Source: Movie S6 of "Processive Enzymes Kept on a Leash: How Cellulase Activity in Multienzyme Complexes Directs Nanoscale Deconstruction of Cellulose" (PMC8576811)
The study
The authors use real-time atomic force microscopy (AFM) in liquid to watch cellulases act on single fibers of bacterial cellulose (Acetobacter xylinum), each a twisted bundle of microfibrils adsorbed on graphite. They compare the intact cellulosome of Clostridium thermocellum (enzymes assembled on a scaffold protein), the naturally free cellulases of the fungus Trichoderma reesei, and a cellulosome whose enzymes have been dissociated from the scaffold.

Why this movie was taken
It shows one fiber exposed to the disassembled cellulosome, to test whether assembly on the scaffold matters for how a fiber is attacked. There are no cells and no fluorescent markers. It is a single-panel AFM height image: colour reports height above the surface, from dark blue (low) through orange to white (high, 25 nm on the colour bar). Scale bar 200 nm. The printed clock, read as h:min:s, runs from 00:00:00 to 02:53:29; about 322 distinct images, so roughly one per 30 s on average. The AFM tip touches the sample while scanning.

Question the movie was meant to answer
How do the height, shape and continuity of the fiber change over time with these enzymes, and where along it?

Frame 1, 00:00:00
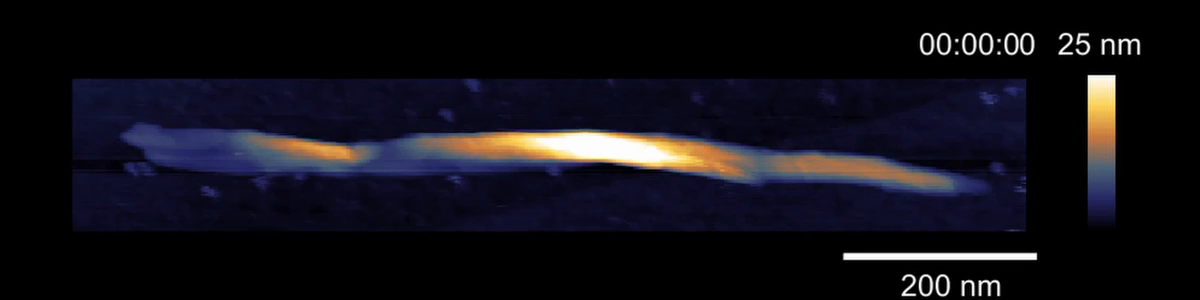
The fiber is a bundle of crystalline cellulose microfibrils, each built from parallel β-1,4-glucan chains that hydrogen bonding and stacking make hard for enzymes to enter. In *C. thermocellum*, endoglucanases cut chains internally, while exoglucanases such as Cel48S thread a chain end and cleave cellobiose off processively. Dockerins normally plug these enzymes into cohesins on the scaffoldin CipA, whose cellulose-binding module anchors the whole complex and concentrates complementary activities at one spot. Here the enzymes are off the scaffold, and many probably bind cellulose more weakly without that shared anchor. The experiment asks whether they thin the fiber all along its surface, work in from the ends, or still cut into it locally.

At clock zero the fiber is continuous over roughly 0.9 µm, with no gap. Its twist probably explains the uneven profile: a central crest reaches or exceeds the 25 nm ceiling, lower shoulders rise on either side, and shallow saddles separate them where the bundle likely lies flatter. The ends taper to a few nanometres, and a low ledge beside the main ridge suggests microfibrils splayed on the graphite. Small particles nearby could be adsorbed protein or cellulose fragments. One frame cannot show whether hydrolysis has begun, and height loss within the saturated crest would initially be hidden.

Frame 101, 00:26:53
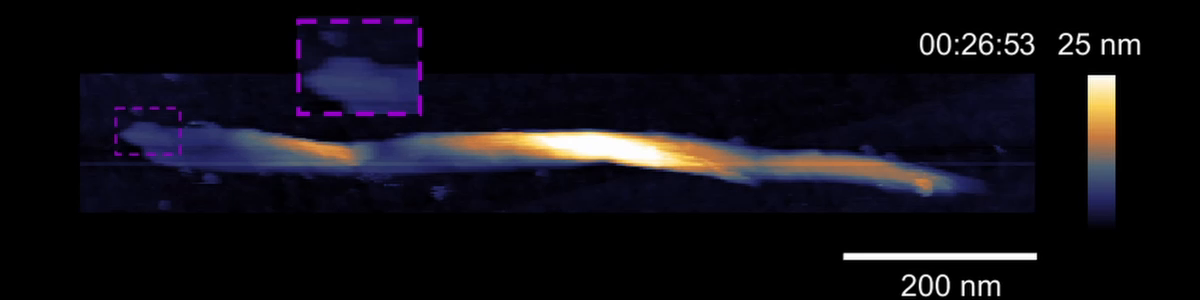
For nearly 27 minutes the fiber resists any hydrolysis large enough to resolve: it stays continuous, both ends hold their positions, and the crest, shoulders and saddles keep their form. Most chains are probably locked in the crystalline bundle, so free enzymes may be binding, cutting occasional surface chains and leaving again without removing a whole layer. Slow initial binding, weak activity or loss hidden within the saturated crest would look similar.

The small particles come and go on the graphite and along the fiber's flanks, which suggests loosely adsorbed protein rather than anchored cellulose, although the scanning tip could also be moving them. A small raised spot now sits near the tapered end at right. It may be a bound protein cluster or a lifted microfibril, but it needs to persist before it counts as attack. The boxed opposite end, a plausible entry point because chain ends and splayed microfibrils are exposed there, shows no clear retreat yet.

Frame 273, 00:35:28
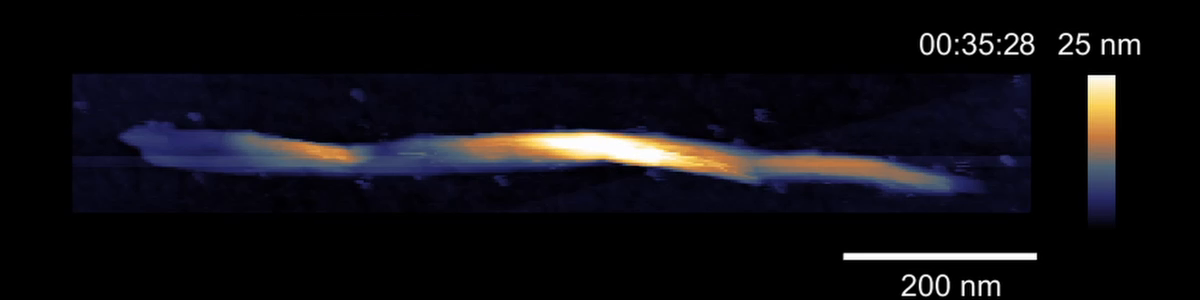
The fiber is still intact after 35 minutes, with both ends in place, but its resistance is probably just starting to give way beside the crest. From about 00:33 the crest's flank facing the blunt end settles roughly 1 to 1.5 nm lower and the high part of the crest begins about 20 nm later along the fiber, while the first shoulder and the taller segment keep their heights. A change this small could be the first loosened surface layer, but it must persist before it counts as erosion, and loss inside the saturated crest would still be hidden.

The population of small particles, probably enzymes or small enzyme clusters, also changes; most visit the fiber and leave without a trace. The raised spot near the thin end is gone by 00:28:27 with the ridge beneath unchanged, which argues for a brief visitor rather than attack. A streaky patch on the saddle beside the crest, present from about 00:28 to 00:29:40, is gone about a minute later, as expected for something loosely held that moves during the scan or is pushed by the tip.

At the boxed end, a small bump stays against one flank through several images, apparently to 00:35:28. It could be an enzyme held longer by exposed chain ends, or protein stuck to the graphite. The end beside it has not receded, so binding there, if real, is not yet producing visible erosion.

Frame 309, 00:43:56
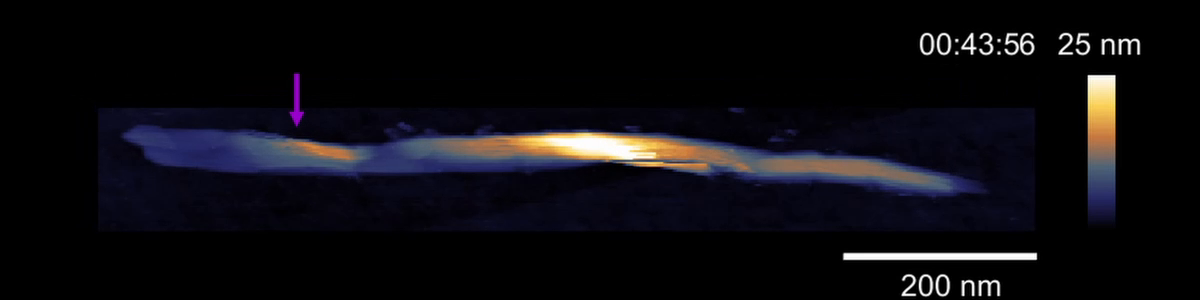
Lasting erosion appears inside the fiber's length rather than at its tips, at the crest and at the first shoulder together. The crest loses most: its high part shortens from both flanks, and the length standing above about 20 nm shrinks from roughly 160 to 125 nm by 00:43:56. The slight lowering on its blunt-end side continues, so that was the start of real loss. The shoulder nearest the blunt end loses height between about 00:36 and 00:40, first on the side facing that end, and its high ridge remains shortened under the authors' arrow at 00:43:56. The fiber stays continuous, so enzymes are probably stripping surface chains or thin microfibrils along it rather than cutting through the bundle. Endoglucanases may have made chain ends that exoglucanases then extended, though these frames cannot identify the enzymes.

On the crest's flank toward the thin end, the smooth edge turns ragged from about 00:36, then splits into a narrow strand beside the main ridge. Its stepped outline suggests a loosened microfibril dragged by the tip, so the lowering on that side may be partly displacement and peeling rather than hydrolysis.

The bump at the blunt end is gone by 00:39:27 without recession beneath it, favouring a temporary visitor.

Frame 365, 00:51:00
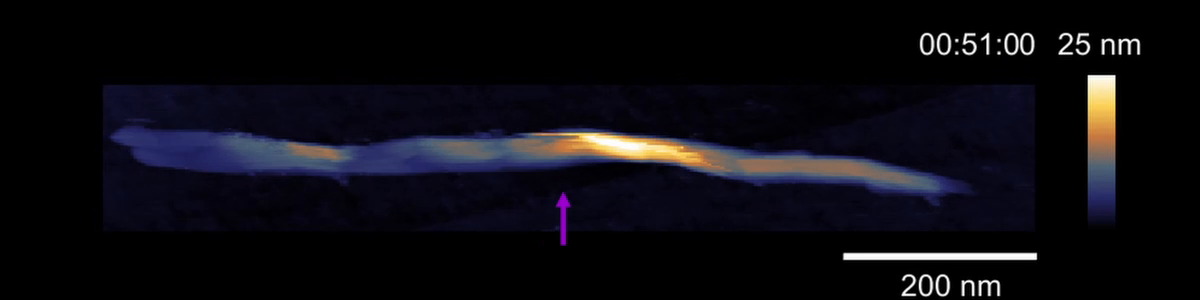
The main attack is now on the crest's side facing the blunt end, which loses height while its high edge retreats roughly 50 nm toward the thin end. That edge holds fairly steady until about 00:49; most of the retreat comes between 00:49:10 and 00:51:00, leaving a thin ridge along one side, perhaps a microfibril not yet removed. Such fast loss after a slow start suggests enzymes gained an entry point, then stripped many chains along a layer, though tip-assisted peeling could contribute. The first eroded shoulder also thins further, dropping about 2 nm between 00:47 and 00:49 and shortening from its blunt-end side. Microfibril chains lie parallel, so this shared direction fits processive exoglucanases working from one type of chain end, but does not prove it.

The strand on the crest's opposite flank is still separate at 00:47:20, merges back over the next two minutes, and by 00:50:24 that flank is smooth and stands about as high and as far along the fiber as before it frayed. Its microfibrils were therefore mostly displaced and then settled, so it is weaker evidence for a second erosion site than I suggested. The fiber remains continuous, with no clear recession at its tips once a shared drift of the image is allowed for.

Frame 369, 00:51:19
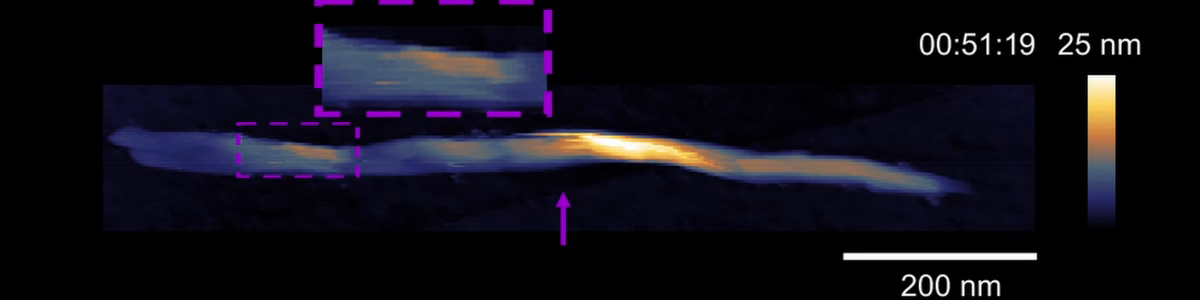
The fiber loses no resolvable cellulose in these 19 seconds, which span only one new scan. The crest keeps its shortened high edge and thin flanking ridge, the fiber stays continuous, and both tips hold. The boxed shoulder's high ridge looks slightly smaller, but by no more than scan-to-scan variation.

What is new is a likely enzyme visit to the eroded shoulder. A raised dash, roughly 10 nm long, appears on its lower flank beside the remaining ridge. That length is plausible for a single cellulase or small cluster, and its confinement to one or two scan lines suggests that it moved, detached or was pushed as the tip passed. A similar streak appears on the fiber's flank below the next shoulder. A briefly lifted cellulose strand or a tip glitch could look the same. If these are enzymes, the already thinned shoulder is still being visited, but one scan cannot show residence, sliding or cutting.

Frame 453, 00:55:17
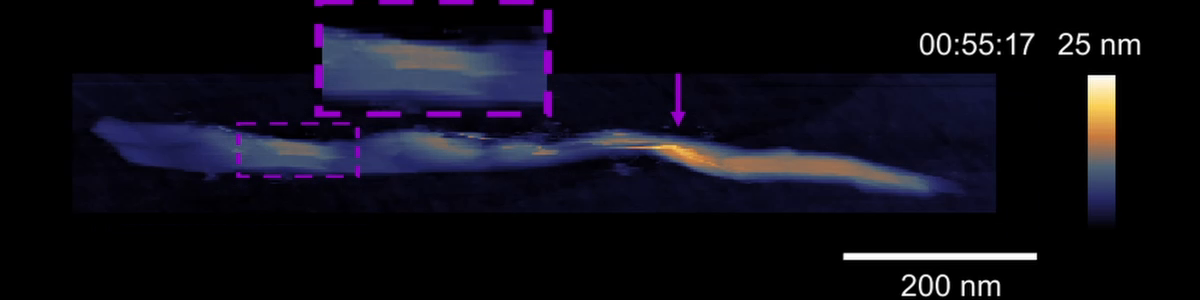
The crest, previously the tallest part of the fiber, now collapses without breaking the fiber through. The thin flanking ridge is largely lost by 00:51:55, and the crest then shrinks only slowly until 00:52:50. By 00:53:09 no part of it reaches the 25 nm ceiling any more; by 00:53:27 it has split lengthwise into a narrow strand and a main ridge, and by about 00:54 the strand has largely gone. By 00:55:17 the high edge has retreated roughly 100 to 130 nm toward the thin end, leaving a lower bundle with a sharp strand on top.

Slow stretches followed by rapid loss suggest that enzymes loosen a microfibril and then expose fresh surface beneath it. A groove along the fiber fits separation between microfibrils, where the tip could lift or sweep away weakened strands. The continued retreat toward the thin end supports directional stripping, but bulk loss cannot reveal individual enzyme runs.

The shoulder beside the crest develops persistent ragged streaks, probably loosened cellulose or bound protein. The tips still hold, so attack remains internal.

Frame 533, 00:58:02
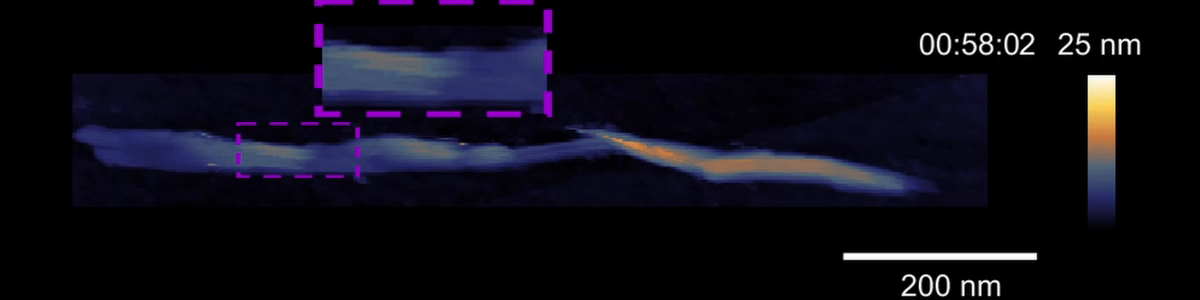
The weakened crest now gives way structurally. Between 00:55:17 and 00:55:35 the bundle beside it drops to a low, narrow bridge about 90 nm long and only some 5 to 6 nm high, and the fiber kinks where that bridge meets the taller segment leading to the thin end. Enzymes had probably removed or loosened enough microfibrils for the twisted bundle to relax or be pushed by the tip, since a jump within about one scan is too abrupt for steady stripping alone. A loose strand projects past the kink toward the blunt end and shortens over the next minutes, as if trimmed or folded back.

The high ridge reaches some 20 nm farther toward the blunt end after the jump, so part of the retreat I described was probably rearrangement, which weakens the directional argument a little.

After the jump the loss is gradual: the sharp ridge lowers and narrows through 00:58:02, and the shoulder beside the bridge flattens and loses its raised spots. The bridge still joins both halves, and the tips show no clear recession beyond a shared image shift.

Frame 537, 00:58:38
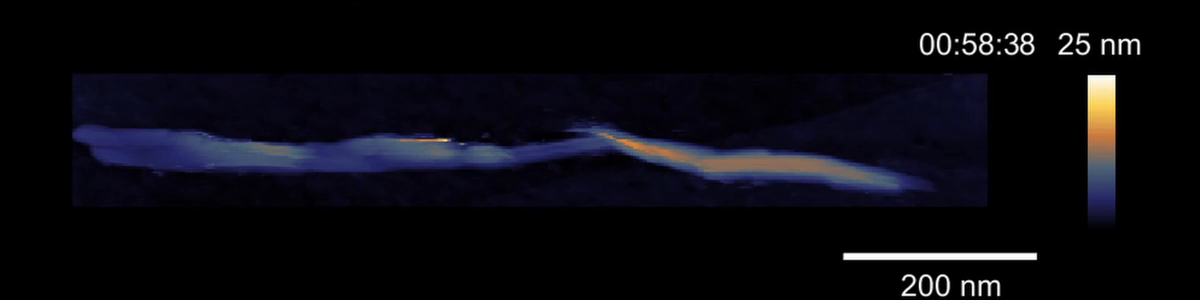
The shoulder between the boxed site and the bridge is probably loosening along one edge while its top slowly thins. Its highest strip shrinks over two successive scans and its blunt-end limit draws back by roughly 25 nm, though a change this small needs to persist before it counts as erosion.

At 00:58:38 a sharp line about 50 nm long stands up along this shoulder's already ragged edge, nearing the top of the height range at its thin-end tip. It is too long for a single cellulase and cannot be new cellulose, so it is most likely a partly freed microfibril that enzymes loosened and the tip lifted. A row of bound enzymes or tip-dragged protein is possible, and because it fills only one or two scan lines, a feedback glitch could mimic it.

Elsewhere the fiber holds: the bridge still connects both halves, the kink and taller segment change little, and neither tip recedes.

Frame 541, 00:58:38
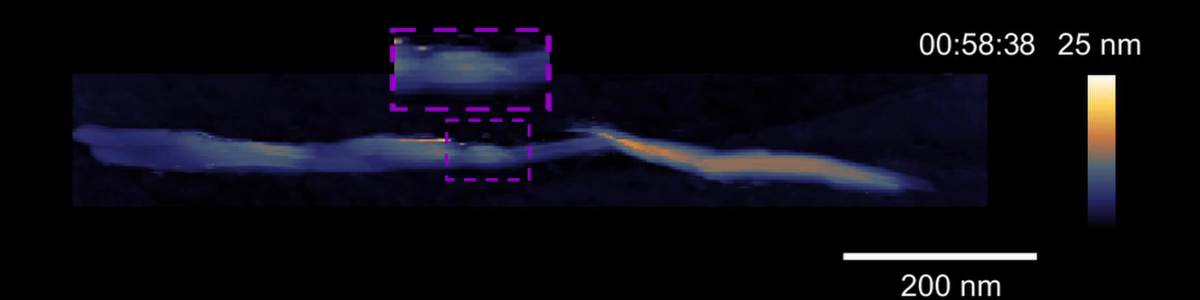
The fiber has not changed: the clock and cellulose surface are the same, and the authors have only boxed and enlarged a stretch about 85 nm long. So this adds no evidence of erosion, and the lifted line on the neighbouring shoulder still rests on a single scan.

The enlarged stretch holds a low mound of cellulose, roughly 50 nm long, left between that shoulder and the thin bridge. It is probably a few microfibrils still stacked above the layers that continue into the bridge. Its tapered point toward the bridge could be where microfibrils end, offering chain ends to exoglucanases, although twist alone could produce the same slope. A raised dot under 10 nm long sits on the edge of the dip between mound and shoulder. It could be a bound enzyme, a cellulose fragment or a tip glitch. If the mound is being stripped, it should shorten or flatten in later scans while the bridge stays continuous.

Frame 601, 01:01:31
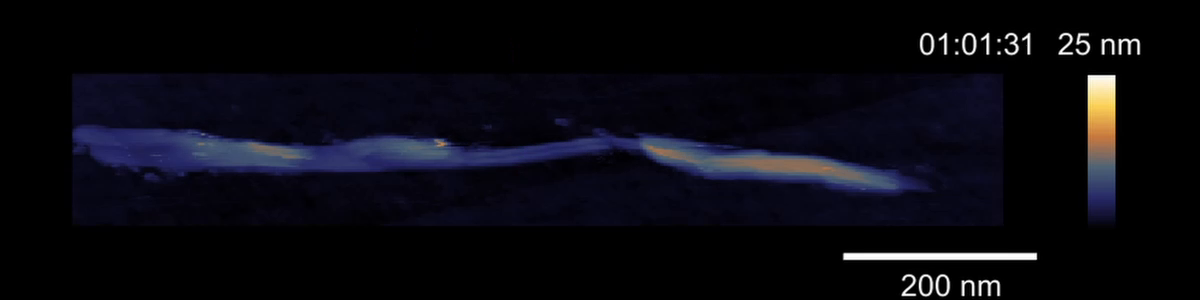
The fiber loses the low mound between shoulder and bridge, as expected if it was being stripped. At 00:58:57 the mound still stands, with fragments or protein streaking its flank; by 00:59:33 most of its height has gone, and the thin remnant fades by 01:00:47. The layers beneath stay continuous, so the low bridge now runs all the way to the shoulder. Enzymes probably loosened these upper microfibrils before they came away, perhaps with help from the tip.

The taller segment also erodes: between 00:59:52 and 01:00:10 its sharp ridge draws back about 30 nm from the kink and the projecting strand disappears. Loss now spreads from both sides of the bridge, which argues against a single stripping direction.

The long lifted line shrinks to a compact spot at the shoulder's exposed corner that recurs through 01:01:31. That persistence favours a frayed microfibril end or bound enzyme cluster over a single-scan glitch. The thin end does not clearly recede; the blunt end has drifted to the scan boundary, so it can no longer be judged.

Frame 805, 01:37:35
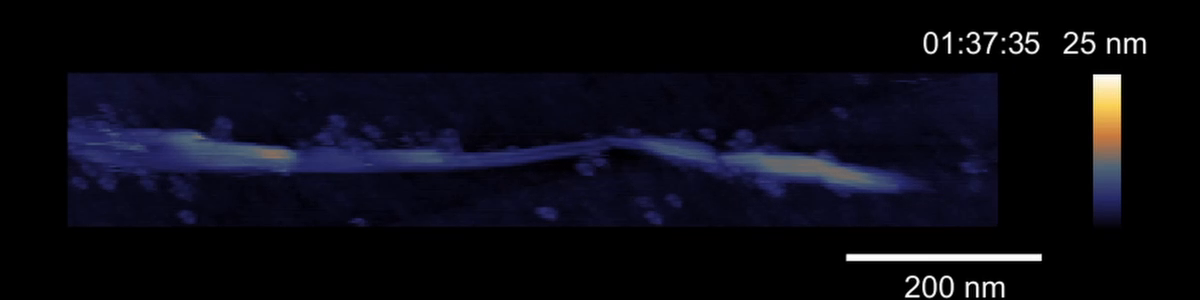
The taller segment now erodes from the kink toward the thin end, thinning layer by layer while the fiber stays continuous. Its high ridge starts about 50 nm farther back by 01:09:53, at the authors' arrow, and about 100 nm back by 01:14:53. It then slows, leaving a lower layer beside the kink and, from about 01:15, a notch where the remaining ridge begins. Enzymes probably stripped one set of microfibrils quickly, then met a more resistant stack; in related AFM work on bacterial cellulose, free fungal cellulases ablate fibrils layer by layer and slow on reaching a stiffer core (PMC13010264). The second shoulder flattens gradually, and the first ends in an abrupt step facing the bridge, as if upper microfibrils stop there.

The low bridge stays continuous through these 36 minutes but is not spared. Beside the kink it sinks slowly from about 6 to 4 nm, while the part nearer the shoulder levels off near 5 nm, so attack seems to spread from the kink in both directions. Tight packing or contact with graphite may keep this loss slow. Rounded particles now crowd the flanks and several stay put on the graphite across scans, unlike the earlier visitors. They are probably protein clusters, some perhaps unproductive. One sits beside the kink, where the bridge is thinning, but crowding alone does not show cutting. The thin end shows no clear recession.

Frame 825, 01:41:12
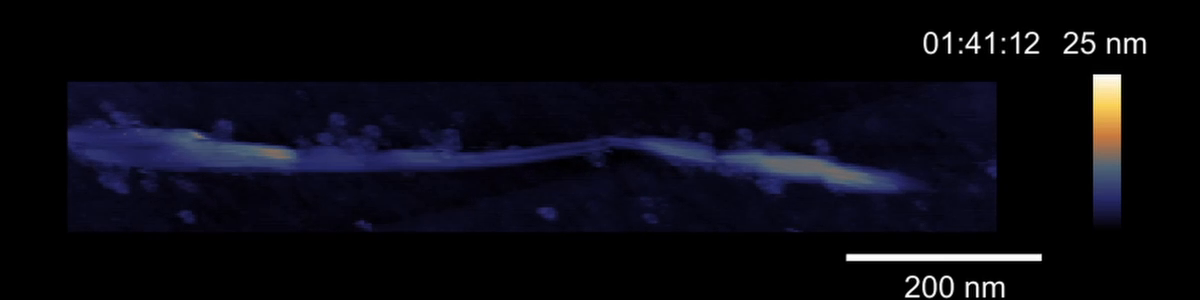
The fiber is largely resisting attack over these 3.6 minutes: it stays continuous, the first shoulder's steep step and the taller segment's notch and ridge hold, and the bridge is at most marginally lower on its kink side. The clear exception is the second shoulder, whose faint remaining crest fades by about 01:39:56 and stays flatter, having dropped about 1.5 nm by 01:41:12, probably as the last upper microfibrils are stripped or dislodged.

Material on the broad blunt end is much more mobile. Short raised dashes there change position from scan to scan and are nearly gone by 01:40:47, leaving smooth cellulose of similar height. Loosely bound protein or fluttering strands moved by the tip would explain this better than erosion. Rounded clusters meanwhile become established against that end and the taller segment's flank, and one comes to rest against the kink, yet the cellulose beside most of them does not visibly thin in this time, so some enzymes may be bound unproductively.

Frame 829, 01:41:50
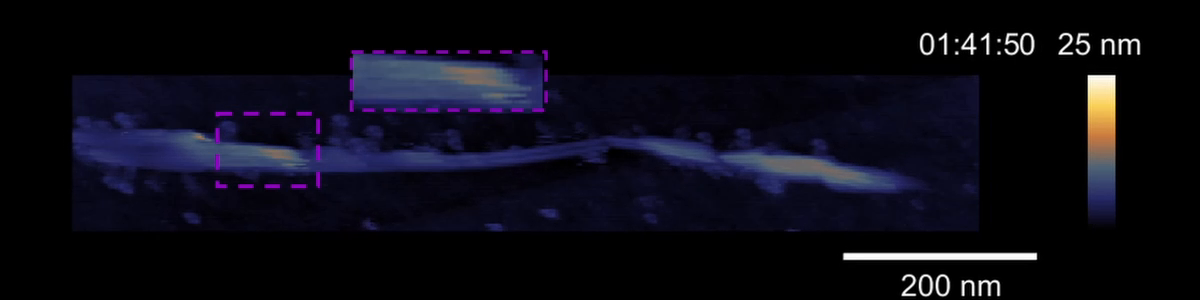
The first shoulder's steep step, which had held for many minutes, now begins to fray. At 01:41:12 its upper microfibrils end together in an almost straight edge facing the bridge. By 01:41:50 that edge is slanted and ragged: the high ridge stops slightly short on one side, while thin strands, one with a separate raised spot, reach roughly 10 nm or more toward the bridge on the other.

Enzymes have probably weakened contacts between neighbouring microfibrils at this face, where exposed ends would give exoglucanases entry points, so individual strands loosen at different rates. The tip could then flick or drag them, as their narrow, scan-line-like streaks suggest. Bound protein moved by the tip could look similar, so this is loosening at most until the ridge clearly shortens.

The layer leading to the bridge keeps its height and continuity. Some faint material beside it disperses while a rounded cluster remains, again without visible thinning beneath.

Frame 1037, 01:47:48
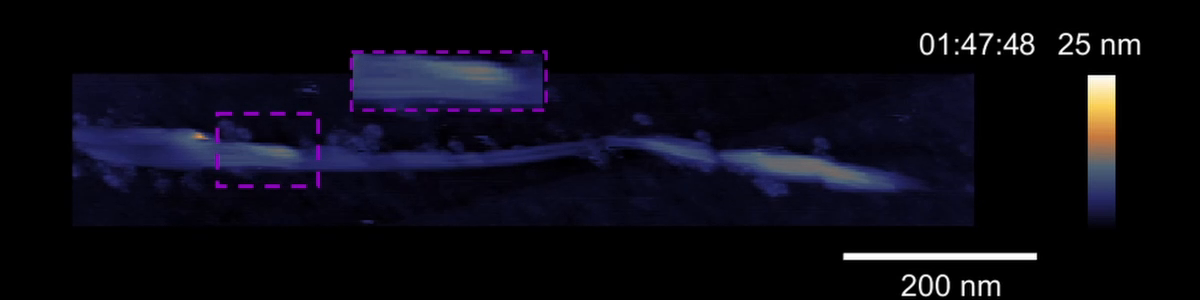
The first shoulder's frayed face is now losing cellulose, in bursts rather than steadily. The loose strands of 01:41:50 are mostly gone or lying flat by 01:43:11–01:44:02. At 01:45:05 short raised dashes break out across the shoulder, and within a scan or so it is smooth again, with one flank lower and a narrower ridge along the opposite edge. That lowering persists to 01:47:48, when the ridge's top is also somewhat lower, so the earlier fraying probably did precede erosion. Enzymes likely freed a few surface microfibrils, which fluttered under the tip before detaching or being swept away; a passing burst of bound protein could explain the dashes, but not the lasting thinning.

The flattened second shoulder also gives up a little more, sinking by about half a nanometre or slightly more around 01:45, so both shoulders are being worn down along their length rather than notched.

A compact spot at the corner on the first shoulder's blunt-end side persists and stands highest at 01:47:48, perhaps a frayed microfibril end or bound cluster. The bridge, kink and thin end largely hold despite attached clusters, while a patch on the graphite appears at 01:46:58 and largely disperses, as a weakly held visitor would.

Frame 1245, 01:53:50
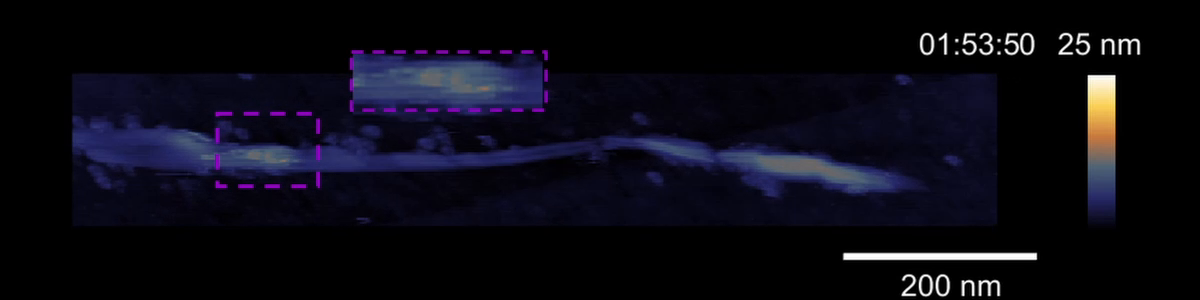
The first shoulder rests and then loosens again, repeating the stop-and-start pattern of its earlier erosion. From 01:47:48 to 01:52:44 its narrow edge ridge stays in place with only small scan-to-scan variation, so no layer is clearly lost. By 01:53:50 short raised dashes cover the shoulder's width and spread toward the blunt end, breaking up that ridge. Enzymes have probably weakened contacts along several surface microfibrils until they flutter or lift under the tip; a burst of mobile protein would look similar. The last such burst left the shoulder thinner, so this one counts as erosion only if the ridge stays lower once the dashes clear.

The compact spot at the blunt-end corner drops by 01:48:39 and returns only weakly, which suits a flexible strand end or an exchanging protein cluster.

The bridge stays joined but keeps wearing down from the kink: the part beside the kink is now just under 3 nm high, about half what it was when the bridge formed, and the lowered stretch has crept some 20 nm farther toward the blunt end. Layers are therefore probably being stripped from it slowly and out of step with the shoulder's bursts. The taller segment holds. A raised spot on the thin end at 01:51:54 is gone by 01:52:44 without recession, another brief visitor.

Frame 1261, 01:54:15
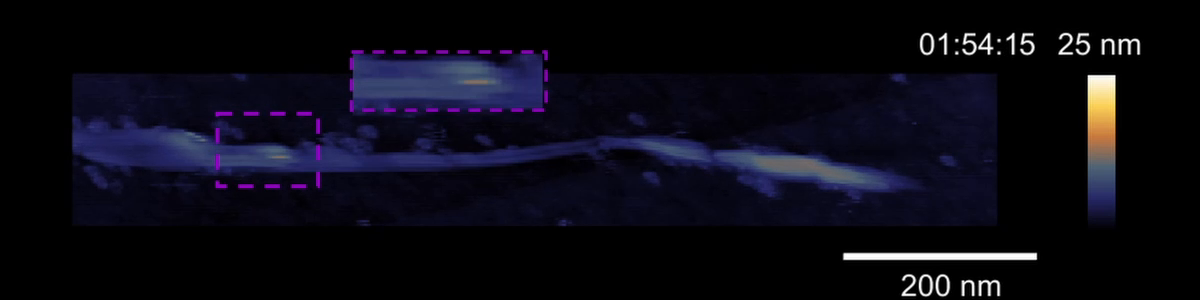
The first shoulder comes out of its burst of loosening with less material standing on top, so this episode probably did remove cellulose as well as disturb it. At 01:53:50 raised dashes spread over most of the shoulder; by 01:54:03 they have shrunk to one compact high patch near the bridge-facing end, and by 01:54:15 the surface is mostly smooth and lower toward the blunt end. What remains is a faint mound and a sharp line roughly 20 nm long. Enzymes probably undercut several surface microfibrils over minutes, so the strands then left within two scans, perhaps swept off by the tip. The line may be the last stub of a strand, or bound protein. Lasting thinning still needs later scans.

A cluster beside the bridge breaks up and partly disperses, so even clusters I called established can be weakly held. The bridge beneath it does not thin, and the thin end holds.

